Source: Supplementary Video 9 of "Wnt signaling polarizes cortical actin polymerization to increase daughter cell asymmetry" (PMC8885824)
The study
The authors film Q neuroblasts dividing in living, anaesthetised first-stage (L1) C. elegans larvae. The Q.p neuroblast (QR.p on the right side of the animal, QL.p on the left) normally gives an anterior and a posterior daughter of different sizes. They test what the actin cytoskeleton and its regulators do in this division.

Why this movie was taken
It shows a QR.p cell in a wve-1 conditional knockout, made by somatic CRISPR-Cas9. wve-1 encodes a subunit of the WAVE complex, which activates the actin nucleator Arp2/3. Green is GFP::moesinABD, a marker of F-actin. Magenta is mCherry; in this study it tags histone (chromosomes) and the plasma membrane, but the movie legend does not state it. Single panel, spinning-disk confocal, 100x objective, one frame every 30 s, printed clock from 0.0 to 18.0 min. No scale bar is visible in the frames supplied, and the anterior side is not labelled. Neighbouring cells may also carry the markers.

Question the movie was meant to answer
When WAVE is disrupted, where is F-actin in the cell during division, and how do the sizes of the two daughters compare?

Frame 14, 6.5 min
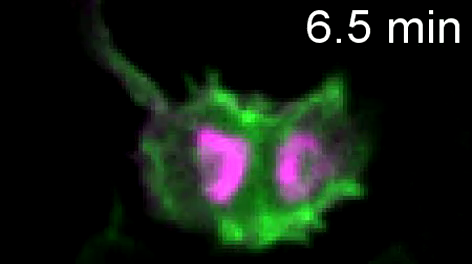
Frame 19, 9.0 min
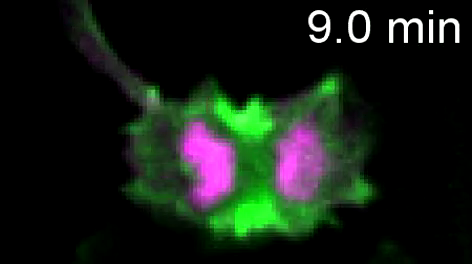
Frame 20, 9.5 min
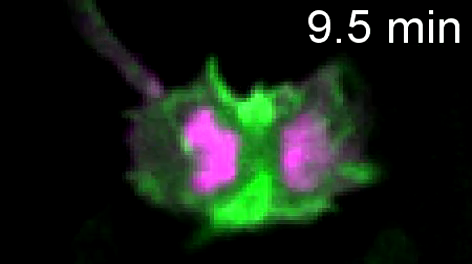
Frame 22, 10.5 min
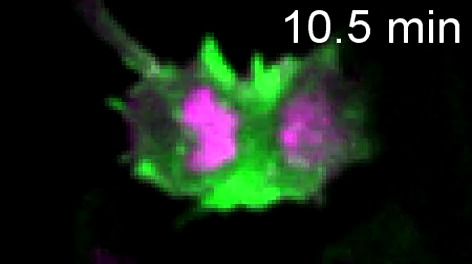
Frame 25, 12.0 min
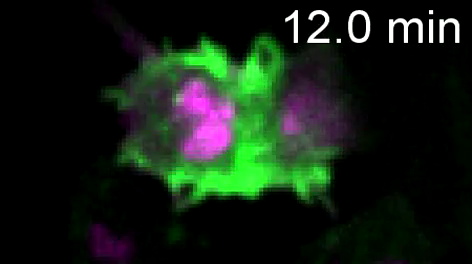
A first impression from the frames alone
F-actin accumulates heavily on both sides of the equator, but only one side makes a lasting outer indentation. Seen: one flank indents from about 5.5-6.5 min. The opposite flank collects an equally large F-actin mass by 9.0 min, yet its outer surface stays flat or slightly arched to 18.0 min, and the equator remains broad. Known: a ring normally closes by myosin II pulling on formin-built filaments, and one-sided ingression occurs in other cells. Inference: assembly and productive ingression look uncoupled on the flat side. The actin there could be poorly organised, low in myosin, or anchored to tissue by the corner spikes. Alternatively, the daughters may already be separate internally and held together by an actin-rich contact, so the apparent stall would be adhesion rather than failed constriction.

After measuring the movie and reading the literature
One-sided dent, but actin spans the division plane
In one filmed worm neuroblast lacking WAVE, actin gathers about equally on both sides of the division plane but only one side dents clearly, while actin gradually fills the whole plane; this may be two daughters pressed together, but one optical plane cannot prove it.

The tests that would decide this, a membrane or cytoplasmic continuity test, depth and a myosin label, cannot be run on this single-plane movie, and the one partial substitute, a membrane line at midplane in magenta, was negative. What follows concerns one cell.

A neuroblast divides when a ring of actin and myosin pinches it across the middle. In this WAVE-deficient QR.p cell, actin gathers on both flanks but mainly one indents. The first reader asked whether actin assembly was uncoupled from pinching.

The picture is largely real. Upper and lower equatorial actin were 249.7 and 248.8 thousand units at 9 min and stayed comparable, with clipping from about 8 min. The upper flank dented by 31 pixels at 6.5 min and 43-50 at the end; the lower by 3-10 up to 10.5 min and 8-18 later, when spikes inflate it and the two sides are briefly close. Equatorial width stayed about 65%.

The outline is a poor guide to closure. Bright actin extends inward from the flat side as well as the dented one, and the actin-poor gap across the plane falls from 110 to 0-7 pixels by 11.5-12.5 min, with 10-11 pixels reappearing late. From 15.5 min the lower mass looks split into two limbs, and the remaining flat edge becomes a dim rim of 9-12 pixels. I infer, at about even odds, two daughters pressed together. A ring arc lying in a thick optical section remains possible, and the gap test was not run on controls.

A lasting flat flank was seen in 0 of 4 control movies, but one flank leads briefly in some, so the contrast is one of degree. Among stills of other wve-1 cells, 1 of 2 looks similar (QR.p) and 1 of 2 does not (QL.p, rounded daughters by 4 min). WAVE loss as the cause is therefore untested, and I do not extend the claim beyond this cell.

The paper states that these knockouts complete cytokinesis and outlines what appears to be this cell as two touching daughters notched on both sides; a different wve-1 cell in the lineage movie gives separate daughters. It does not discuss one-sided ingression in the passages read.

The nearest paper opened describes unilateral furrowing in the C. elegans zygote; another shows that blocking Arp2/3 slows sea urchin furrows. What is left as new is a single example in a wve-1 Q neuroblast: a modest case of known behaviour, not evidence that actin was uncoupled from constriction.

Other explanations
1. Actin assembly uncoupled from constriction on the flat flank (low myosin, disorganised filaments), about 0.12. For: shallow contour from 6.5 to 10.5 min with plentiful actin. Against: actin moves inward from that flank. No myosin label, so untested.
2. Spikes or adhesion hold the outer margin open while the ring closes, about 0.15 alone. For: long lower corner spikes from about 11 min. Against: the flank is already flatter at 6.5-9 min. No force test.
3. Ring arc above or below focus, or tangential cut of the lower flank, about 0.18. For: focus jumps (frame 13; right nucleus area between 794 and 3627 px), late dim rim. Against: lower edge is sharp (3-5 px) from 8 to 15 min while still flat.
4. Display saturation: explains part of the apparent equality, not the contours.
5. Ordinary early lead of one flank, prolonged in this cell: some controls lead on one side early (Video 4 frame 22, -0.03/0.11; Video 13 frame 14 at threshold 100, 0.02/0.39). Compatible with the main explanation.

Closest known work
Nearest opened: PMC12013513: unilateral furrowing in the C. elegans zygote, leading and lagging ring edges, role of anillin; says unilateral closure is common. Same: one edge leads. Differs: embryo, no WAVE loss. Left as new: only a single example in a wve-1 Q neuroblast with an actin-filled, weakly indented flank.
PMC7705106 (opened): CK-666 slows but does not block sea urchin furrowing. Differs: no one-sidedness in passages read.
PMC11125515 (opened): Q.a/Q.p divisions; NMY-2 not anterior-posterior asymmetric in Q.p; occasional persistent bridges in nmy-2(ts). Differs: no comparison of flanks in passages read.
PMC10709429 (not opened; abstract): obstructing ring-directed cortical flow causes asymmetric ring closure in C. elegans embryos.
PMC4203819 (not opened; abstract): cytokinesis in C. elegans larval vulval precursors within tissue.
PMC10331462 (not opened; abstract): SCAR/Arp2/3 in fly neuroblasts.

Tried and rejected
Convex-hull depth (kept; late lower values inflated by spikes). Shoulder-normalised depth, top/bottom: two-sided in controls at Video 5 frame 9 (0.63/0.51), Video 13 frame 19 (0.22/0.24), Video 1 frame 4 (0.16/0.16), Video 4 frame 26 (0.12/0.21 at threshold 50; 0.45/0.54 at 100). Results against a clean contrast: Video 4 frame 22 (-0.03/0.11), Video 5 frame 8 (-0.09/0.11), Video 13 frames 12-14 at threshold 100 (about 0/0.19-0.39). Nuclear positions there were set by eye, attached neighbours disturb Video 5, and main-movie upper values were unstable. Midplane membrane line: none found, not validated. The across-plane gap test was run only on the main movie. Searches found no WAVE or Arp2/3 loss causing one-sided closure.

